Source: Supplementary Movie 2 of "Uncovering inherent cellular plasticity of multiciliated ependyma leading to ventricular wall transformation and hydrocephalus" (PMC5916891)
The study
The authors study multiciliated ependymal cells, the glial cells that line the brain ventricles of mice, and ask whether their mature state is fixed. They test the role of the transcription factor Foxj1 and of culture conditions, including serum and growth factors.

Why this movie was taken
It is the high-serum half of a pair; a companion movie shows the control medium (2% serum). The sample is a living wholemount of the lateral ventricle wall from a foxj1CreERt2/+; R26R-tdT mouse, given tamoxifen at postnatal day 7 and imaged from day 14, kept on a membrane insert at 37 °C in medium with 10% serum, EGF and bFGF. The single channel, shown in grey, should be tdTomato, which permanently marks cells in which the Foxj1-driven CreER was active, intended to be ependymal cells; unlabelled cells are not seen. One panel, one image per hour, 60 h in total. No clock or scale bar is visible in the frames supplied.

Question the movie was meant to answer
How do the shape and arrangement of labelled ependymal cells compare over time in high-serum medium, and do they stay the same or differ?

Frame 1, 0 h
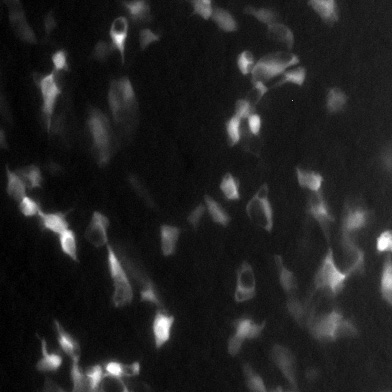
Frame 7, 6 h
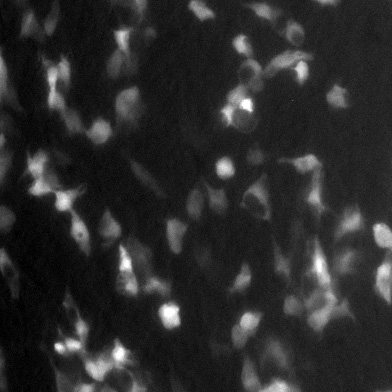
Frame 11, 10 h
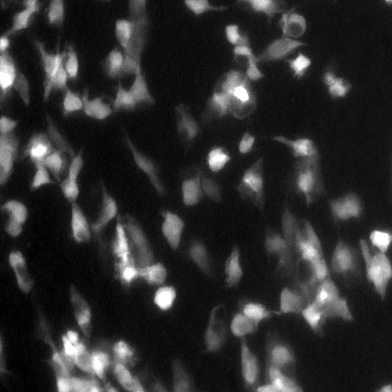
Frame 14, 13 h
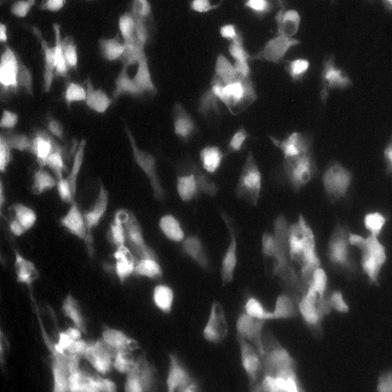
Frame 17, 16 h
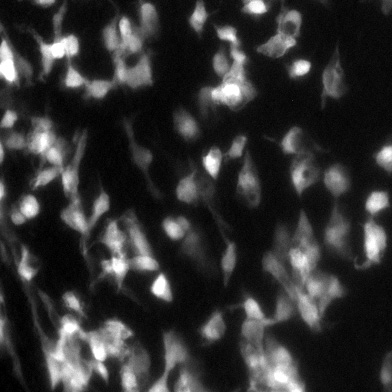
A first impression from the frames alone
The final alignment axis is already present in a few labelled cells at time zero. Seen: at 0 h the left chain, the tapered cell next to it and a very faint slender streak left of centre all lie on roughly the same oblique axis that most strands adopt after 26 h. The streak sharpens into a slender bipolar cell by 8-11 h. Most other labelled cells at 0 h are blocky. Inference: high-serum medium may not create a direction. It may let loosened ependymal cells read an axis the explant already holds, such as tissue planar polarity, vessels, axons, neuroblast chains or anisotropic membrane tension. Known: the ventricle wall has planar polarity and oriented neuroblast chains. The notes describe alignment as emerging at 26 h and do not trace it to the starting frame.

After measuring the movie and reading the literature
Late cell strands follow an axis already there
In one piece of mouse brain-ventricle wall, most elongated labelled cells already leaned along one common direction in the first image, and the long strands seen two days later ran along nearly the same direction, though whether the strands inherit it was not shown.

The decisive tests are missing or went against inheritance. There is one high-serum explant followed from its start; its local axis map at 0 h does not predict the later map beyond the shared mean (p 0.08-0.60, 12 comparisons), although the same test works where a persistent pattern exists; and cells could not be tracked into the strand stage. What follows is therefore about one field.

The observation itself is confirmed and is broader than reported. In frame 1, 37 of 54 elongated cells lie within 30 degrees of the late strand axis, where 18 would be expected by chance; 6 point more than 60 degrees away. Thinning to well-separated cells leaves the order intact (p 0.001). Left and right, bright and dim cells agree, and rotating the image rotates the axis. Without segmentation, the axis is 104 degrees at the start and 108 at the end, while order rises from 0.21 to 0.37. The faint streak is real. So the direction is not new at 26 h; length and density of processes are.

A wall that starts ordered is expected. A 2025 preprint reports that lateral-ventricle ependymal cells are elongated and mutually aligned, nearly orthogonal to the anterior-posterior axis. The low-serum explant also begins with an axis, 43 of 69 elongated cells, but loses it by 60 h. A P21 wholemount with another driver shows none, so this cannot be called general.

Do the strands read this axis? Two unrelated axes would agree this well about one time in eleven (my arithmetic). Cells keep their own orientation for 5-10 h (22 and 14 cells), not clearly at 15 h (10 cells, p 0.059). The source paper's Fig. 6c shows a cell lying roughly crosswise at 12 h that sends a near-vertical process by 24 h. A cue shared across the field fits better than each cell remembering its own axis.

That cue is unknown. The field shrinks unequally in the first ten hours, in a direction compatible with the cells, and more than the low-serum explant; but between 20 and 30 h its longer direction lies across the strands. Strain at mounting, tissue polarity, vessels, axons and neuroblast chains all remain open.

The paper displays this field in Fig. 6b but measures only transformed cells; Figs 6 and 7 and Supplementary Figs 5 and 9 contain no orientation analysis. What is left as new is modest: in one explant, late strands share the starting axis. Turned explants of known orientation would decide it.

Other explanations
1. Mechanical strain from dissection, mounting or settling on the insert sets both axes. For: unequal shrinkage by frame 11 (stretches 0.982 and 0.898; less-shortened direction 82 deg, 90% CI -18/+28; 102 deg at frame 6), compatible with the cell axis; the low-serum explant deforms less (1.010 and 0.985). Against: the cells are biased in frame 1, before the measured shrinkage, though earlier tension is possible; and between frames 21 and 31, as strands form, the longer direction is 175 deg (CI +/-15), across the strands. About 0.25.
2. Coincidence: strands align by crowding, substrate or flow, independently of the start. For: n=1, no local inheritance, Fig. 6c cell turns. Against: order never drops to zero before rising. About 0.3.
3. Unlabelled vessels, axons or neuroblast chains as guide. For: known anatomy; a shared-cue reading fits the negative local test. Against: single channel, nothing seen. A variant of the tissue explanation; untested.
4. Mislabelled or progenitor-like slender cells make the tract. For: the streak is slender and faint at frame 1; the paper admits early (P0) induction can label progenitors. Against: the bias holds in bright and dim halves and over the field. Strand ancestry untraced. About 0.1.
5. Imaging artefact. Against: near-symmetric noise, round cells look round, another axis in Movie 1. For: the weak 98-deg background texture is unexplained. About 0.03.

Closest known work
Nearest, opened in passages: PMC11870595 (bioRxiv 2025). Same: wild-type lateral-ventricle ependymal cells are elongated and share a long axis, nearly orthogonal to A-P (mean 96 deg, r 0.865, 198 cells, 5 animals). Differs: fixed tissue, apical outlines, no serum, dedifferentiation or time course. This already covers the starting order. Left as new: only that, in one explant, the later strands run along the same axis.
PMC5916891 (source, opened): the shape change, no axis.
PMC11049274 (opened in passages): dissociated ependymal cultures with some elongated, non-ciliated cells with processes; no orientation.
PMC7850623 (not opened; listing): epithelial colony elongation, a distant parallel.
PMC6281643 (not opened; listings): p73 and ependymal planar polarity; no dedifferentiation in the abstract shown.

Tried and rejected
Cell-by-cell or local inheritance: not supported (12 of 12 comparisons p>0.05; earlier, weaker null mixed). Segmentation bias: rejected by six settings and rotation. Clustered neighbours inflating the p value: thinned test still p 0.001. Axis confined to left or bright cells: rejected. Blur artefact: no large smear. Tracking to strands: too few tracks, 17 by frame 16. Drift as the axis: mostly vertical, so only a loose relation. Movie 3 as a crop of Movie 2: no consistent match. Cultures as clean negative controls: too few cells. Ten searches found no direct report of inherited orientation (35 and repeats within them).

